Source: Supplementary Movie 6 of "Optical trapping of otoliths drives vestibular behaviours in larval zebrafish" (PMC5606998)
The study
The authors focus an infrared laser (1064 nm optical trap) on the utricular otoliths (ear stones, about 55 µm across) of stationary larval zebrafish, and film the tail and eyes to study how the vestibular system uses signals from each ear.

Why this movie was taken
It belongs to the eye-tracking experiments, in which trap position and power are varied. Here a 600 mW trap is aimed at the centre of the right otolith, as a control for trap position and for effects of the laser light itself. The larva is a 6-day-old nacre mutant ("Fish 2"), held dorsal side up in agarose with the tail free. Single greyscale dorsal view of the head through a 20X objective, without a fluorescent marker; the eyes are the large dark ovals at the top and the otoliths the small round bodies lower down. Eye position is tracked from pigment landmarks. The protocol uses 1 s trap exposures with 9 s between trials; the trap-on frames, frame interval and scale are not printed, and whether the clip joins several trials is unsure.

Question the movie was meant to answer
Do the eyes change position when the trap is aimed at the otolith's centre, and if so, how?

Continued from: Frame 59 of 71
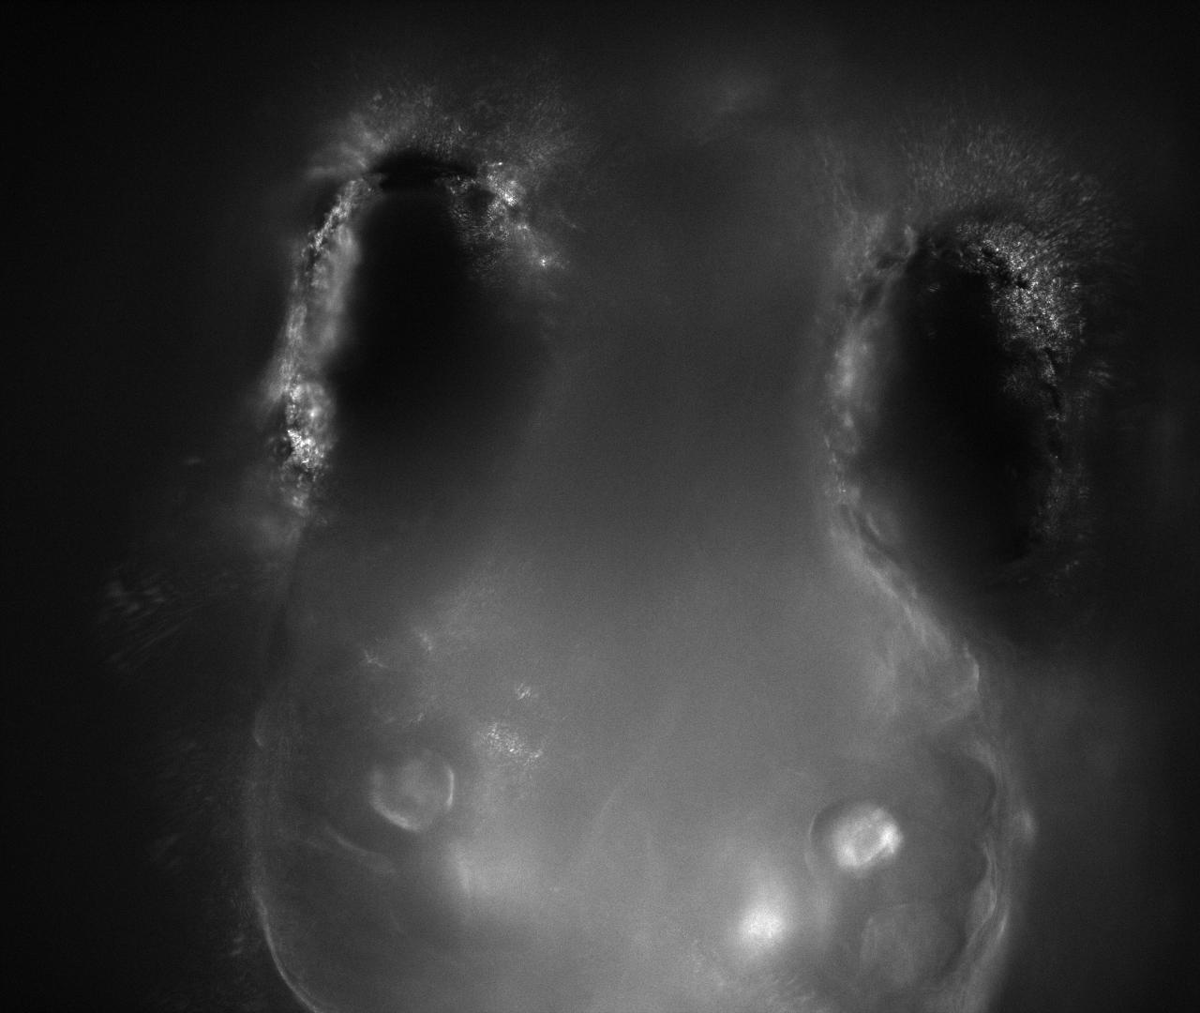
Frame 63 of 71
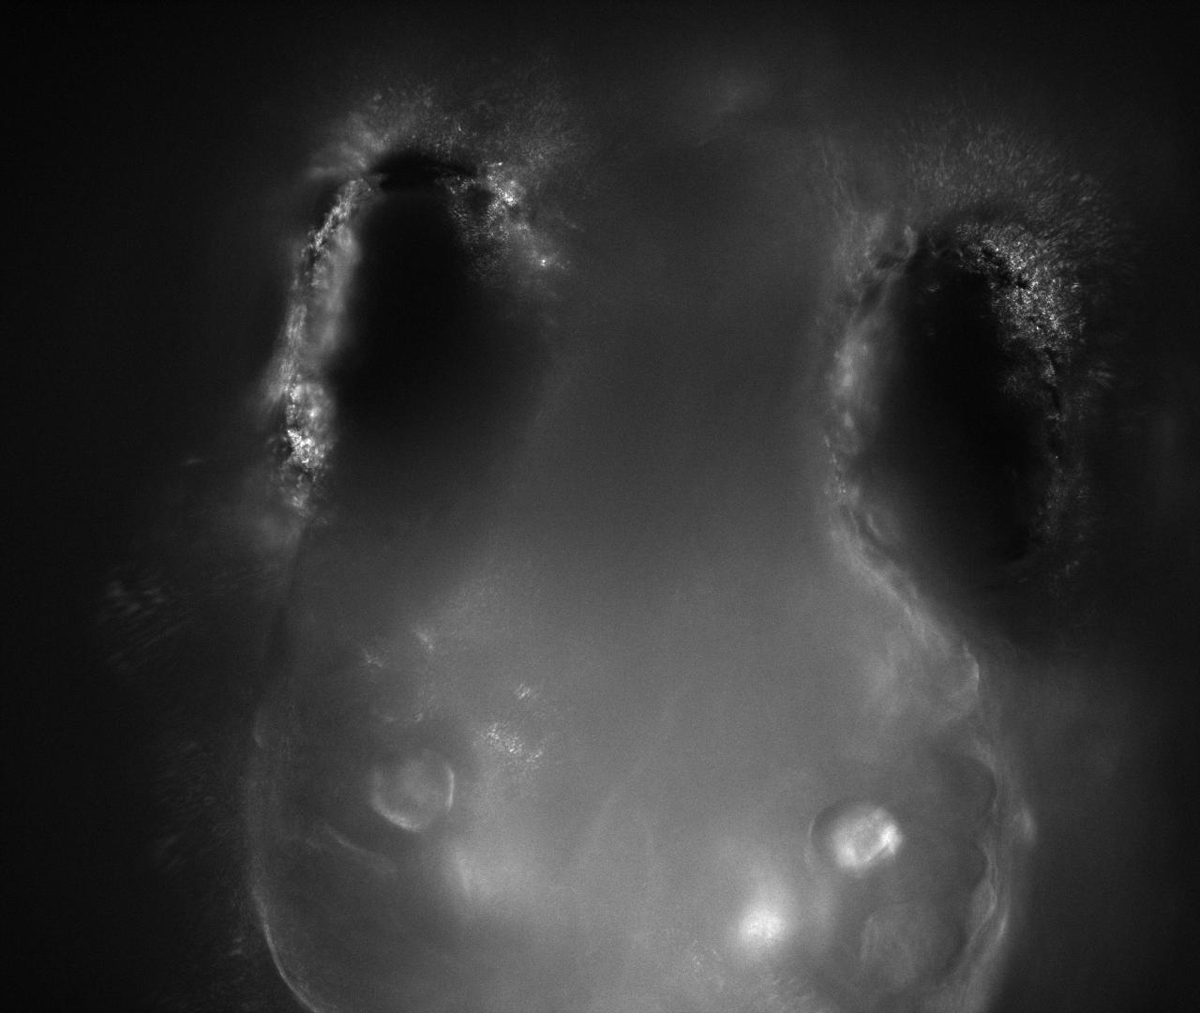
The larva's eyes give no off-response over four more frame steps: no saccade, roll or rebound appears. The far-side eye's nasalward drift continues, if anything a little faster than before the trap. A drift that starts before the stimulus and outlasts it is better explained by slow relaxation of gaze holding than by the beam, although the change of pace leaves a small effect possible. Both utricular otoliths remain seated, so the drive from the two ears has probably stayed balanced.

If the exposure was the 1 s pulse, roughly 0.55–0.6 s has now passed since switch-off, more than half the exposure time. A slow off-response from adapted hair cells, or one driven by tissue cooling, therefore becomes less likely, though one too small for these landmarks to resolve remains possible.

Stillness alone would not show that this larva's vestibulo-ocular pathway is responsive. The companion trials on the same fish supply that control: a trap on the lateral edge of the same stone shifts both eyes promptly toward the opposite side. The missing roll here therefore probably reflects the beam's central position.

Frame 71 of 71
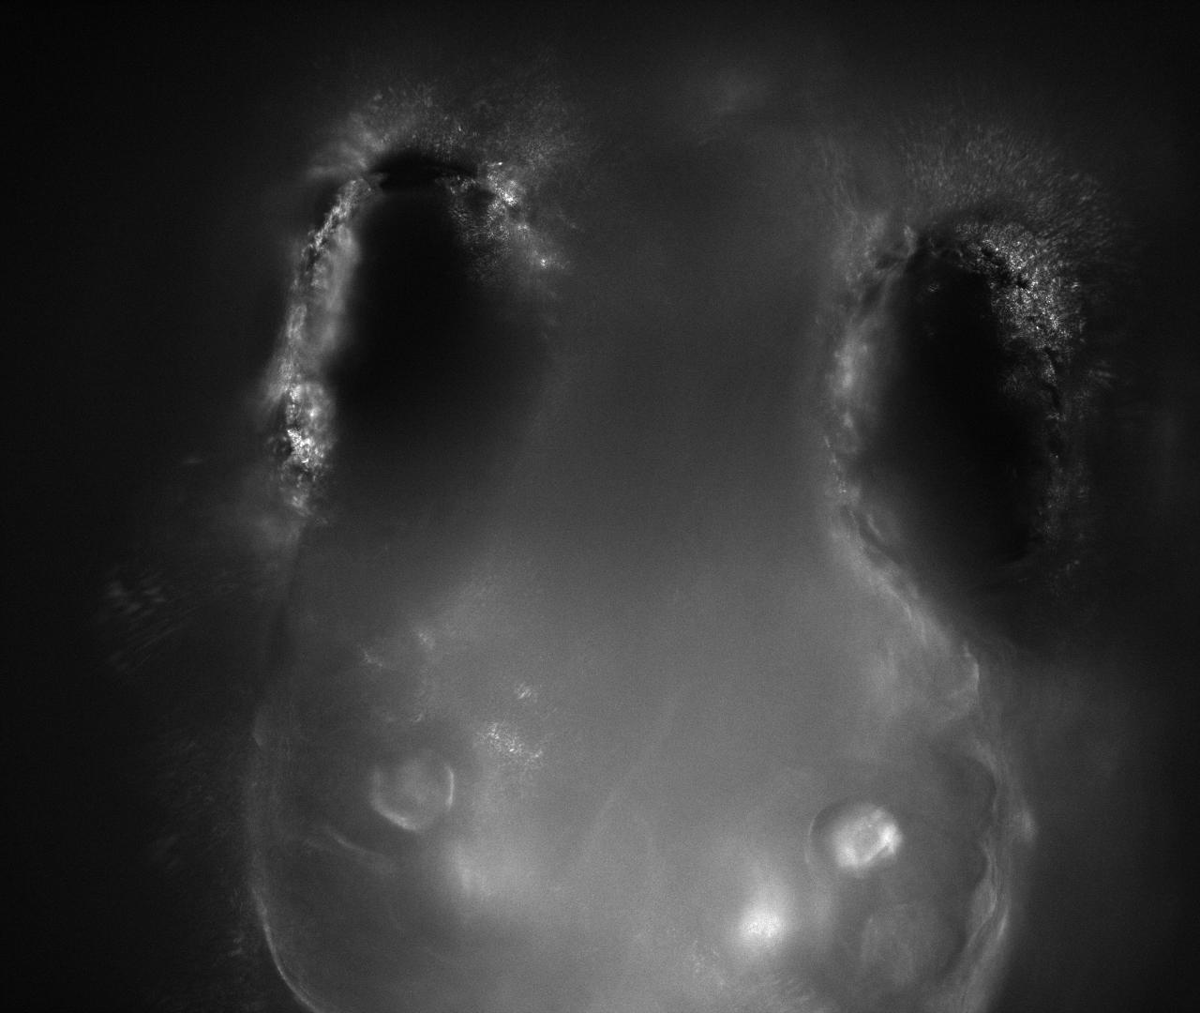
The larva ends the clip without a saccade or a roll of either eye, but not with both eyes where they began. The far-side eye has turned about 0.8° nasalward since the first frame, moving its rim by one to two micrometres, in a drift that was under way before the trap and continued after it. The eye beside the lit ear is back close to its starting place, and both utricular otoliths stay seated.

About as many frames have now followed switch-off as the trap was on, roughly 1 s if that was the protocol pulse. The hindbrain pulses have slowed again to about six frames apart, so the heart probably quickened with the exposure and then recovered. A delayed eye rebound from adapted hair cells, or from cooling, is unlikely at this resolution.

For this single exposure, then, the eyes give no reflex of the kind an off-centre trap evokes in this fish. The centred beam probably gave the utricle little net sideways force, or stimulated opposed hair cells in balance, so the hindbrain received no directional signal. Light, warming and axial push at 600 mW were not enough to roll the eyes, though they may have touched the heart rate and shifted the head very slightly.

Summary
In larval zebrafish, a dense otolith in each utricle shears hair-cell bundles when the head tilts or accelerates, and hindbrain neurons turn that signal into counter-rotation of the eyes. Here the head is held still and an infrared trap is aimed at the centre of one otolith.

From frame 1 to about frame 30, one eye holds its posture while the other, on the side away from the targeted stone, drifts slowly nasalward. The targeted stone turns faintly grainy at frame 31 and fills with scattered trap light at frame 32, when the label appears. It stays lit through frame 51 and is dark again at frame 52. If this is the 1 s protocol pulse, each frame spans roughly 50 ms, putting onset near 1.5 s and offset near 2.5 s of a clip about 3.5 s long.

No saccade or roll accompanies the trap, and neither utricular otolith visibly shifts within its ear. The far-side eye turns about 0.8° over the whole clip, at about 0.010° per frame before, 0.011° during and 0.015° after the trap. The drive from the two ears therefore probably stayed balanced, because sideways forces on the stone, or signals from opposed hair cells, nearly cancelled.

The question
No reflex of the expected kind occurs when the trap is aimed at the otolith's centre. Frames 1–30 give the baseline, frames 32–51 the exposure, and frames 52–71 the period after release. In the companion trial at 600 mW on the lateral edge of the same stone in the same fish, both eyes shift toward the opposite side by several micrometres within a few frames. Here any shift tied to the beam is about a quarter of a micrometre or less.

The eyes are not perfectly still, however. The nasalward drift of the far-side eye can be noticed when the clip is looped, but it starts before the beam and continues after it, so it is probably imperfect gaze holding. Its slightly faster pace afterwards leaves a small influence possible.

The companion trials show that the reflex works, so this clip is a useful control: it argues against light, warming or axial push as strong triggers of an eye roll. It cannot exclude very small rotations, or silent versus cancelling hair-cell activity. Repeated trials and hair-cell calcium imaging would settle these.

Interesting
First, the heart may respond although the eyes do not. The hindbrain and one ear brighten and dim rhythmically, probably with the heartbeat: about every 6.2 frames before the trap, about 4.8 at the quickest around switch-off, and about 6 again by the end. The pulse also quickens in the same fish's 600 mW off-centre trial, and less at 200 mW. Both ears also creep backward together by about 0.4 µm during the exposure and partly relax afterwards. Warming or arousal could explain both; confidence is moderate for the rhythm and low for the cause. Filming the heart while trapping beside the otolith would test it.

Second, a deeper body behind and medial to the targeted stone also speckles while the trap is on (frames 32–51). It may be the saccular otolith receiving stray light, in which case the beam is not confined to the utricle. The dark eyes brighten very slightly as well. That light reaches the deeper body is fairly certain; its identity is a guess. Focusing through the ear, and imaging saccular hair-cell calcium during trapping, would test this.

Third, the lit stone is probably the left one. The legend of this clip says right, but the companion movie of the same fish, in the same view, labels this stone LO, and an unmirrored dorsal view agrees. Confidence is fairly high. It matters for which ear's output is being tested, and the authors' trial records would settle it.

